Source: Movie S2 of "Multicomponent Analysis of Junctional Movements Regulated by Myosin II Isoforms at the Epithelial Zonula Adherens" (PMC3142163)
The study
The authors film cell-cell junctions in confluent monolayers of MCF-7 cells, a human breast epithelial line, and measure junction position over time in control cells and in cells depleted of Myosin IIA or Myosin IIB. The focus is the zonula adherens, a belt-like adhesion structure at the apical interface between cells.

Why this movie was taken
It is the control condition. Human E-cadherin is knocked down by shRNA and replaced with mouse E-cadherin fused to EGFP. Controls in the study received an empty virus expressing soluble mCherry, which is not displayed as a separate colour here. The single greyscale panel shows E-cadherin-GFP (bright = more signal) in one z-section at the level of the zonula adherens, taken from a spinning disc confocal z-stack movie (Movie S1) at 37°C. One frame every 102 s; the printed clock (min:s) runs from 00:00 to 49:18. No scale bar; the analysis used 0.11 µm per pixel, but whether this file keeps that scale is unsure.

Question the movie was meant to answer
How do E-cadherin-marked junctions behave over about 50 min in control cells?

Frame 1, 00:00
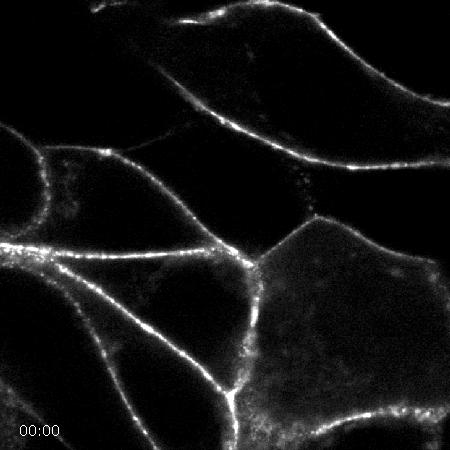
Each line is a contact where MCF-7 cells hold one another through E-cadherin. Its extracellular domains bind across the gap between neighbours, while its tail, through β-catenin and α-catenin, couples to cortical actin. In the zonula adherens, Myosin II is known to pull on that actin, so a contact's position and shape reflect a balance of tension along it and forces from the cells on either side. Cadherin is also continually delivered, clustered and endocytosed. The movie tests how far this balance lets junctions move when both Myosin II isoforms are present, the baseline for the IIA and IIB knockdowns.

At the start the monolayer has an established junctional network. E-cadherin is concentrated at borders, leaving most cell interiors dark. Two contacts bounding the wedge-shaped central cell are nearly straight, consistent with line tension, though shape alone does not measure it. Denser beads along them suggest cadherin clusters. That cell's right-hand border is broader and patchy, probably where the section cuts sloping lateral membrane or the junction is less compact. Other borders curve or are faint, and one near the centre is only a row of puncta, so contacts differ in cadherin content, tilt or height. One frame cannot show which are stable.

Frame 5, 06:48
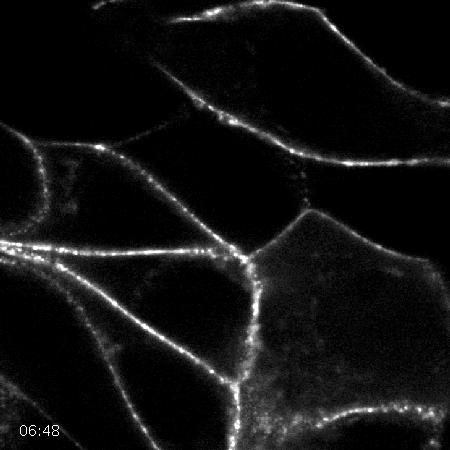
The cells keep all their neighbours while the central group moves as a mechanically coupled sheet. The large right-hand cell's peak travels farthest, up and to the left, whereas contacts at the far upper right move less. Another cell island in the z-projection (Movie S1) does not follow, so this is not simply stage drift. Both ends of the wedge-shaped cell's right side rise, the lower slightly more, so that side shortens by only about 2-4%, near the limit of what can be resolved. The contact ending at its lower vertex loses a slight bend, while the one running to the peak begins to bow. Probably tension and pulling between neighbours are being redistributed.

E-cadherin is also rearranging within contacts. The upper part of the wedge's right side narrows and brightens, while the left part of the upper diagonal contact broadens by nearly half. This could be cadherin gathering in one contact and dispersing in another, or sloping membranes changing tilt in the section. The faint row of puncta persists, so this weakly marked contact is at least not transient.

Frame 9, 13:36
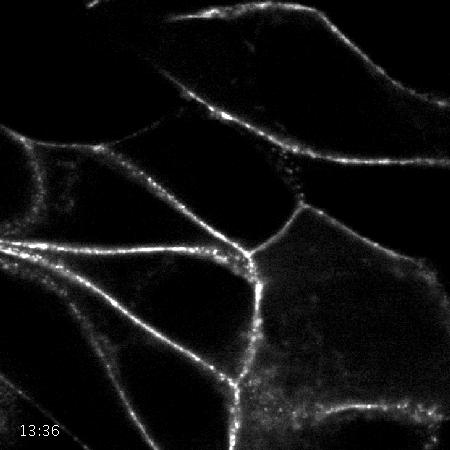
The monolayer stays connected while contacts around the wedge-shaped cell's upper right corner are remodelled. The upper diagonal contact resolves into a sharp vertex, and the contact above the wedge now bends down in a broad, beaded band to meet the right side below that vertex. Between them the cell above touches the large right-hand cell. The z-projection (Movie S1) shows these two meeting points already separate at 00:00, so the section is revealing an existing contact, not a newly formed one. Below the band, E-cadherin on the wedge's right side keeps narrowing and brightening, consistent with compaction or membrane turning upright, while the lower part narrows only slightly.

The right-hand cell's peak shifts up and to the left while the upper wedge vertex moves slightly to the right, so the contact between them shortens by about 10% and stays bowed toward the right-hand cell. These converging shifts rule out uniform drift and suggest locally unequal forces, probably actomyosin contractility, though cell crawling or pressure could contribute. The puncta above the peak shift with it and spread without forming a continuous belt.

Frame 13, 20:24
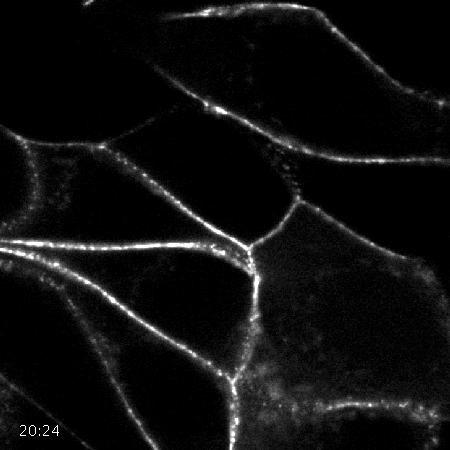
The monolayer keeps its neighbour contacts while the wedge-shaped cell's right side, measured to the upper vertex, lengthens by about 5%. Its upper vertex moves gradually upward, more than the shared shift of the field, while its lower vertex hardly moves. The slight early shortening has therefore not continued, and this side is not contracting toward a neighbour exchange. As it extends, the short contact to the right-hand cell's peak shortens further, by about 5%, and bows more. Probably tension along that contact and its neighbours is being redistributed, though neighbour movement could also pull the vertex.

E-cadherin on the lower part of the right side loses about a quarter of its peak signal and looks more diffuse, although its width hardly changes; the membrane may be tilting again, or clusters dispersing. Above it, the upper segment becomes a narrow line, and the broad band tightens slightly into distinct strands while keeping its position below the vertex. The puncta persist without forming a belt.

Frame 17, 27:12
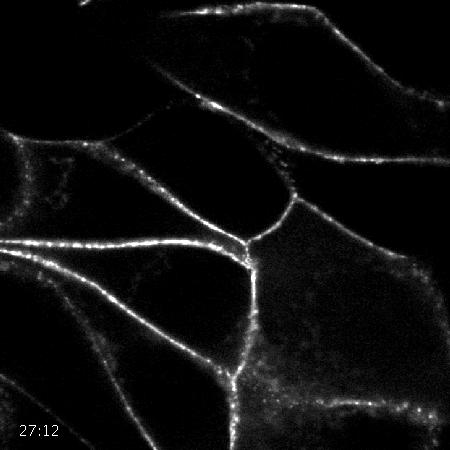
The cells remodel cadherin within their contacts this time and barely change contact lengths. The strands bounding the top of the wedge-shaped cell near its right corner draw together frame by frame toward one arched line, although separate strands are still distinguishable. The lower right-hand border narrows and brightens again. Probably E-cadherin is gathering into a tighter belt, perhaps with cortical actin, or sloping membrane is turning upright. The left part of the upper diagonal contact, in contrast, stays broad and beaded, so the tightening is local to certain contacts.

With the band resolved, the cell above the wedge clearly touches the right-hand cell along a short link between two separate vertices. The link stays about as long, suggesting a stable arrangement for now. The contact to the right-hand cell's peak shortens only slightly more and keeps its bow, as both its ends move upward with the central cells while contacts at the far upper right hardly move: deformation or movement is local.

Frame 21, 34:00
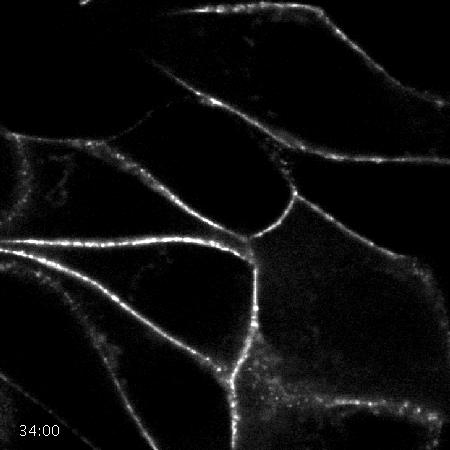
The cells keep their neighbours but redistribute E-cadherin within and between contacts. Along the wedge-shaped cell's right side the signal tightens into a thin line, most clearly in the lower part, with bright clusters midway where the side bends more sharply. The z-projection (Movie S1) shows the border between the right-hand cell and the cell below meeting this bend, so it is a three-cell vertex and the side combines two contacts. Because its top and bottom vertices move apart, this side lengthens by about 3% even as it narrows. Narrowing is therefore not the same as end-to-end contraction; probably the membrane turns more upright or cadherin gathers into a tighter belt, while neighbours stretch the side.

The short link between the cell above and the right-hand cell keeps its length, but its E-cadherin fades in the last two steps, along with the adjoining end of the upper diagonal contact. Nearby contacts stay bright, so bleaching is unlikely, and the link remains bright in the projection. The junction is therefore leaving this section, not losing its cadherin. The wedge's upper-corner strands now form a single line.

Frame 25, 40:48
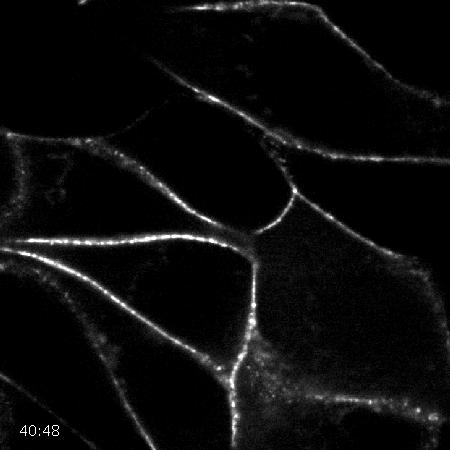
The cells stay joined, but in this section the meeting point of the wedge-shaped cell, the cell above it and the large right-hand cell loses its compact E-cadherin lines. The fading spreads over successive frames from the short link into the ends of the upper diagonal contact, the arched contact and the contact to the right-hand cell's peak, then levels off in the last step, leaving a broad, weak haze. The z-projection (Movie S1) still shows the link and both its vertices brightly marked, so this corner has moved out of the section while keeping its cadherin and its neighbours. Probably the cells' heights are changing there.

The change is local. The wedge's right side stays thin, lengthens slightly and keeps its bright clusters at the bend, while the border below the right-hand cell gains a sharper stretch toward the wedge. The puncta above the peak align into a more continuous line nearest it. A thin line was visible there in the projection from the start, so this contact is probably entering the section, not assembling anew. Focal drift alone would not readily produce these opposite changes.

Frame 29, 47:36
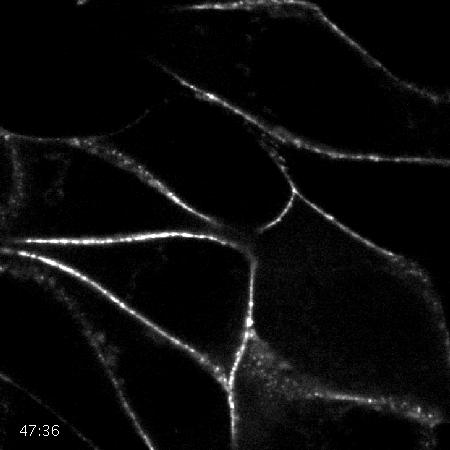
The cells keep their neighbours while E-cadherin in this section concentrates at the bend in the wedge-shaped cell's right side. The clusters there merge into one dominant bright spot by 44:12, and it persists just above the three-cell vertex where the right-hand cell and the cell below meet the wedge. A bright cluster lay at this vertex in the z-projection (Movie S1) from the start, so the spot may partly be an existing cluster coming into the section. The segment below it thins, loses its curve and lengthens modestly as the wedge's lower vertex slides downward. Straightening with lengthening suggests the segment is being stretched, probably by neighbours, rather than shortened by its own actomyosin. Laser cutting would be needed to test its tension.

At the wedge's upper right corner the compact lines, after holding nearly steady until 44:12, fade further. The wedge's left tip also grows hazier, and the left part of the upper diagonal contact remains a loose row of puncta. Membrane height and tilt thus keep changing locally, and cadherin may be reorganising with them.

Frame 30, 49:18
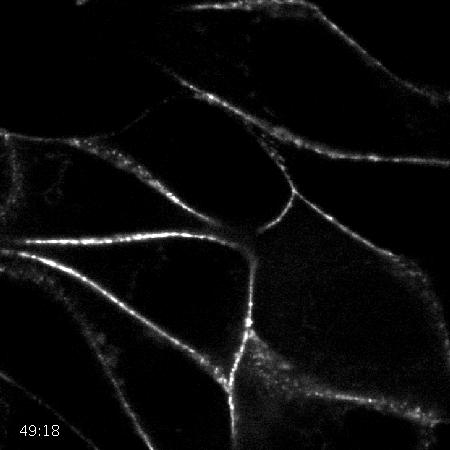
The monolayer holds its arrangement over this last 102 s, with no clear change in contact length or new junction. E-cadherin stays concentrated in the bright spot just above the three-cell vertex on the wedge-shaped cell's right side. That spot has now outlasted several frames, so it is probably an anchored cluster, although steady turnover of its molecules would look the same. At the wedge's upper right corner the remaining line ends fade a little further, by roughly 15-20%, while the contact above the wedge stays as bright elsewhere. The link cannot be traced in this section, but the z-projection (Movie S1) still shows it, so the cell above and the right-hand cell remain neighbours.

Across the 50 min these control junctions stay continuous and keep their partners, yet they are not static: the wedge's right side ends clearly longer than at 13:36, and the contact to the right-hand cell's peak shorter and more bowed. That fits slow, local shifts in the balance of forces, probably including actomyosin tension, but only comparison with the Myosin IIA and IIB knockdowns can show what each isoform contributes.

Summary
MCF-7 cells hold together through E-cadherin, which binds between neighbours and couples through catenins to cortical actin. Junction position should therefore reflect actomyosin tension along each contact and the pull or push of adjoining cells. Contacts persisted for 49 min while shifting unevenly: the right-hand cell's peak moved up and to the left, mostly before 27:12, whereas contacts at the far upper right moved much less. The wedge-shaped cell's right side, which combines several contacts, shortened by at most a few percent by 06:48, then lengthened by about 10% between 13:36 and 34:00. The part still visible afterwards went on lengthening. The contact to the peak shortened by about a fifth between 06:48 and 34:00 and went from nearly straight to strongly bowed.

E-cadherin organisation changed too. At the wedge's upper right corner, strands tightened into lines by 34:00, then gave way to haze by 40:48, while clusters at the bend in the right side merged into one bright spot by 44:12. The z-projection of the same cells (Movie S1) keeps the corner bright throughout, so the haze there is a junction leaving the section, not lost cadherin.

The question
The movie answers this largely in outline. In these control cells, E-cadherin junctions persist and keep their partners but are mobile: over minutes they shift, bend and change length by about 5-20%, and neighbouring contacts behave differently. The frames at 00:00, 13:36 and 27:12 show the movement and bowing best; those at 34:00 and 40:48 show the corner dropping out of the section. The projection shows the link there surviving to the end, so no neighbour exchange occurred at that corner. Unequal movement within the group, with another island of the culture moving the opposite way, excludes stage drift as the whole explanation. One field cannot give a typical rate or show what Myosin IIA or IIB contributes. In MDCK cell pairs, IIA favoured the temporal stability of new junctions and IIB their straightness and spatial stability (PMC6756789); testing that here needs tracking across many junctions in controls and knockdowns.

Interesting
1. The contact between the cell above and the right-hand cell shortens and bows toward the right-hand cell, while the wedge's right side lengthens (06:48 to 34:00). The changes are clear; their cause is not. The cell above may have higher pressure, or neighbours may be pulling. Laser cutting of both contacts, with traction measurements, could separate line tension from forces across them.

2. A bright cadherin spot appears just above the three-cell vertex (34:00 to 49:18). The vertex is confirmed by the projection, which also shows a bright cluster there from 00:00, so I am less confident that cadherin newly condenses. It could reinforce a site where tensions converge. FRAP would measure turnover; vinculin imaging would test for load.

3. One corner leaves the section while the puncta above the right-hand cell's peak align into a nearly continuous line (27:12 to 49:18). Opposite changes in one field suggest that cell heights change locally, carrying junctions through the plane. I have moderate confidence, because the projection shows both contacts throughout. Measuring each junction's height in the full z-stack, with an F-actin marker, would test this.

